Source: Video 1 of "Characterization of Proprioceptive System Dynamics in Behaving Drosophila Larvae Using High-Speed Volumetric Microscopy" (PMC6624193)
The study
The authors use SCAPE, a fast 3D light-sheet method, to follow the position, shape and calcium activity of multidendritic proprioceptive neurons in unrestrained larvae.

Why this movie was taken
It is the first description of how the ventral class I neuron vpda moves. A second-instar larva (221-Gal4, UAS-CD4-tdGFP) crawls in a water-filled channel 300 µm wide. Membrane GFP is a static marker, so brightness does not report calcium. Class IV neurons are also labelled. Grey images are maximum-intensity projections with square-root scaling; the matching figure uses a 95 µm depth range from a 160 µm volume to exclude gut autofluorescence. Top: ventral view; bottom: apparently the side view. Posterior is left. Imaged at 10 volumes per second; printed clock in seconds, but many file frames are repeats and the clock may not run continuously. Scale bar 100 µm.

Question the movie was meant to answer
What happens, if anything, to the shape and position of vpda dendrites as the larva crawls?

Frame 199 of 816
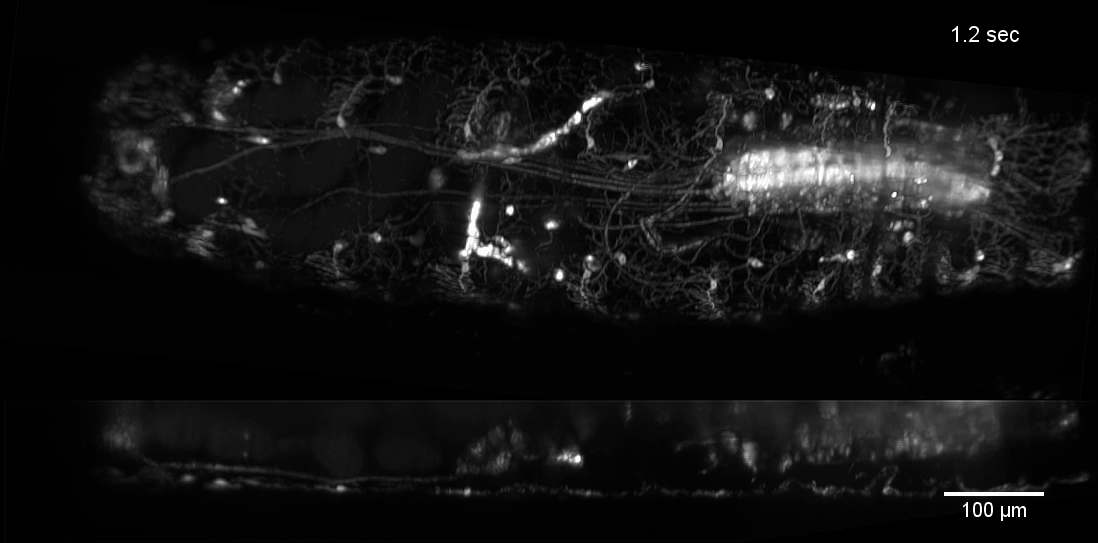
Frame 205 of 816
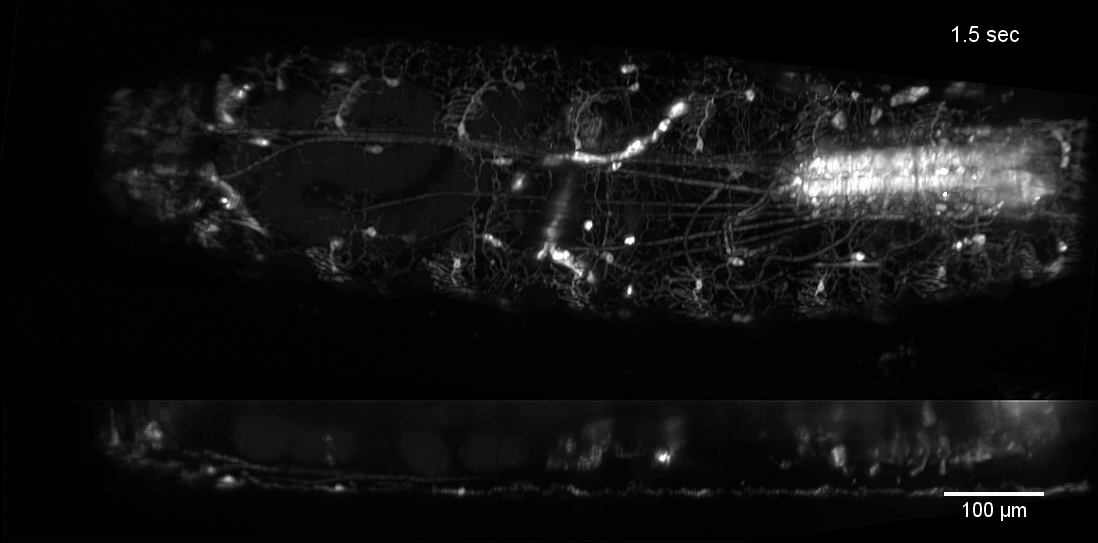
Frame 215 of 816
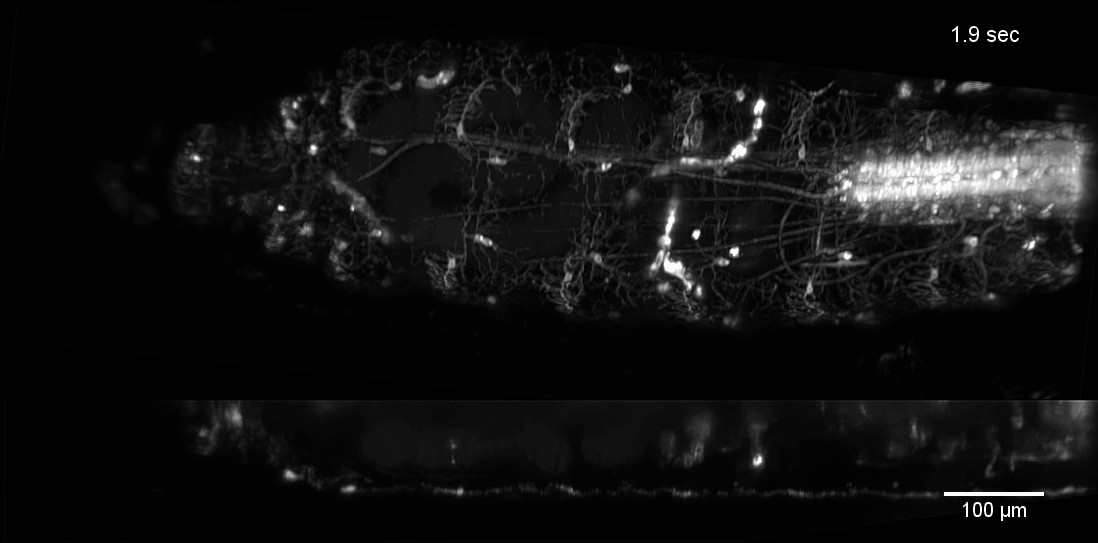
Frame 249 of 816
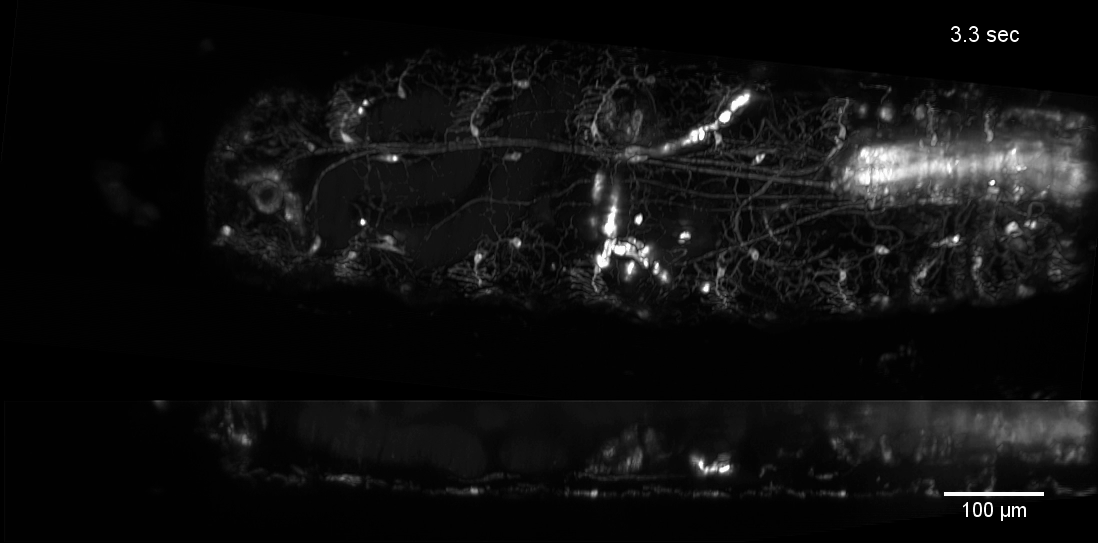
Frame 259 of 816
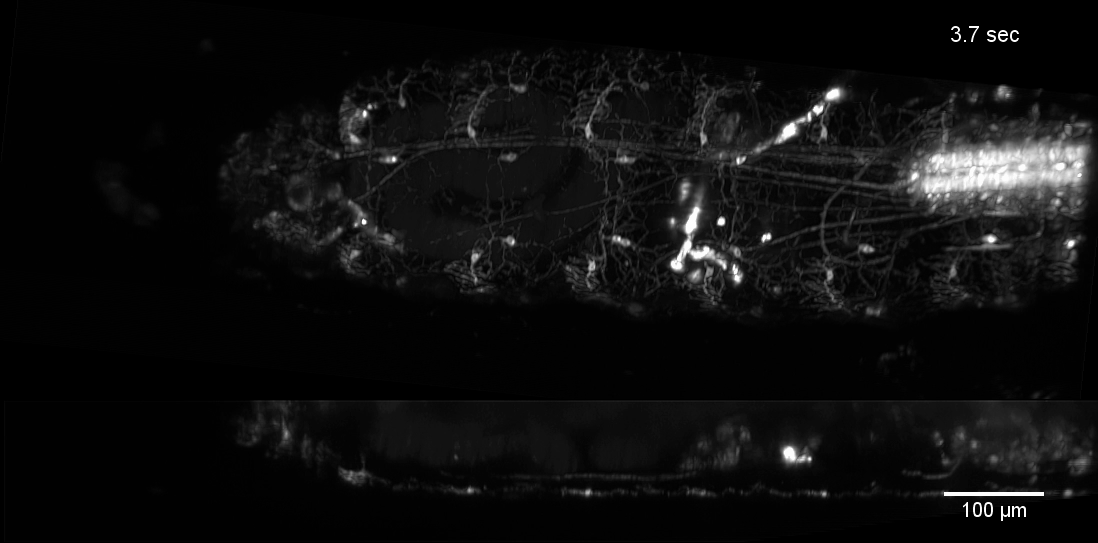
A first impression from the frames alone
A spindle-like cell aligned with the body axis straightens in long segments and bunches in folded ones. Seen: a bright cell body carries a thin, straight process along the body axis, roughly at right angles to the vpda main branch. In relengthened segments (203-229, 455-473) the process is straight, very roughly 80-90 µm long. When the same region is folded (429-443), only a short, thick, bead-like remnant is visible, and it is straight again within about 0.2 s. Short, thick versions also appear beside the folded cord at 247-249. Established: bipolar dendrite neurons are a known class of larval stretch-sensitive proprioceptors. Inference: this may be a ventral bipolar neuron, loaded when the segment lengthens, while vpda folds when it shortens. The two could then form an opposed pair in one segment. The background and notes do not mention it.

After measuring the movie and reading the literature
Ventral bipolar sensory neuron folds with each crawl
In one crawling larva, one thin sensory cell lying lengthwise in the belly wall bunched up in both of two body waves and straightened again, as the same paper already shows for a named neuron, vbd, which it finds active on contraction rather than stretch.

Three tests that would settle the finding cannot be run on this file: 3D contour length, a vbd-specific marker, and calcium in this cell. What can be judged is its projected shape.

As a peristaltic wave passes forward, one cell in the ventral wall beside the nerve cord changes shape with its segment. A bright soma sits to one side of a thin process along the body axis. In the long segment the process is straight; in the shortened segment only a short, thick, beaded remnant lies beside the soma; then it straightens again.

This happened in 2 of 2 measured waves, in 1 cell of 1 larva. The movie replays one recording at two speeds, so the reader's early and late frames are partly the same volumes. Hand-read length is 64 +/- 5 um in long segments (10 volumes) and 28 +/- 7 um in shortened ones (6 volumes), not 80-90 um. It follows the mean of the spacings to the vpda cells in front and behind (r = 0.97), better than either alone (0.70 and 0.86), but the volumes are not independent and the readings were not blinded. An automatic tracer agreed only in direction.

The cell is most likely vbd, the ventral bipolar dendrite neuron. Position matches the paper's scheme, and the off-axis soma and folding match vbd labelled with another driver in Figure 3I and supplement-6 and -7, which probably show one animal. Against this, the process is clear in only one hemisegment, is shorter than the roughly 100 um cell in Figure 3I, and the soma may belong to a neighbour, since similar somas occur where no process is visible. Nearby nerves bow into loops instead of shortening, which makes a passing nerve unlikely.

The reader proposed that this cell is loaded by lengthening and opposes vpda. Geometry cannot show loading. The source paper measured activity: vbd calcium peaks during contraction, as vpda's does, and the stretch-active cell is dorsal dbd. A later connectome paper agrees that dbd is the only known stretch receptor of the six proprioceptors. So the bipolar-neuron half of the interpretation is probable and the opposed-pair half is contradicted.

The source text says dbd and vbd dendrites fold as the segment contracts, and Figure 3I and Video S4 show it. What remains is that 221-Gal4 seems to label one vbd in this animal, a labelling detail of little biological interest. Whether the process folds or shortens elastically, and what moves it, stays untested here.

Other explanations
(1) The process is vbd but the bright soma is a neighbouring cell such as class IV vdaB. For: similar somas without a visible process sit at the same place relative to vpda in posterior segments, and a second blob appears beside the soma when folded (433, 443, 635, 645). Against: known vbd somas are equally off-axis and the process is thickened under the soma. About 25%, overlapping with the main explanation; does not change the folding. (2) Nerve, muscle edge or trachea passing under a soma. Against: finite ends, travels with the soma, shortens with the segment, while nearby nerves cross segments and bow into loops. About 7%. (3) Ventral chordotonal or other cell. No scolopale-like cluster seen, but not excluded by a marker; about 6%. (4) Display, blur or duplicate-frame artefact. Against: graded over successive unique volumes and repeated on a second wave; about 2%. (5) Elastic shortening rather than folding: cannot be separated in 2D here; Fig 3I'/I'' show known vbd bending in ventral and side views.

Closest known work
PMC6624193 (source, opened): nearest. Same folding shown for vbd with 1129-Gal4; differs in driver and in measuring calcium; contradicts the proposed opposition of the ventral bipolar cell and vpda. PMC10410283 (opened at passages): names vbd, states dbd is the only known stretch receptor among the six proprioceptors, treats vbd as contraction-sensing, and says vbd does not exist in T3. PMC4506125 (opened at passages): dbd is a stretch receptor by electrophysiology; dorsal, not ventral. PMC7837678 (opened at passages): uses 221-Gal4 as the vpda driver; its abstract says vpda responds to contraction; no relevant passage on vbd found. Left as new: only that one apparent vbd is visible in this 221-Gal4 larva, with its projected length.

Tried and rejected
Automatic ridge tracing: right direction, but lengths leaked onto crossing nerves and the soma; replaced by hand-read ends, which were not blinded. Threshold segmentation of vbd in supplement-6: fragments the dim ends and merges with gut signal, so it does not confirm lengths there; comparison stays qualitative. Apparent lag of relengthening (36 um when posterior spacing is already 109 um at frame 443): not kept as a lag, because the anterior spacing is still 55 um then. Side view: too crowded to trace the cell by eye. Frames 443-473 as an independent repeat of 199-205: rejected, the same data replayed slower.

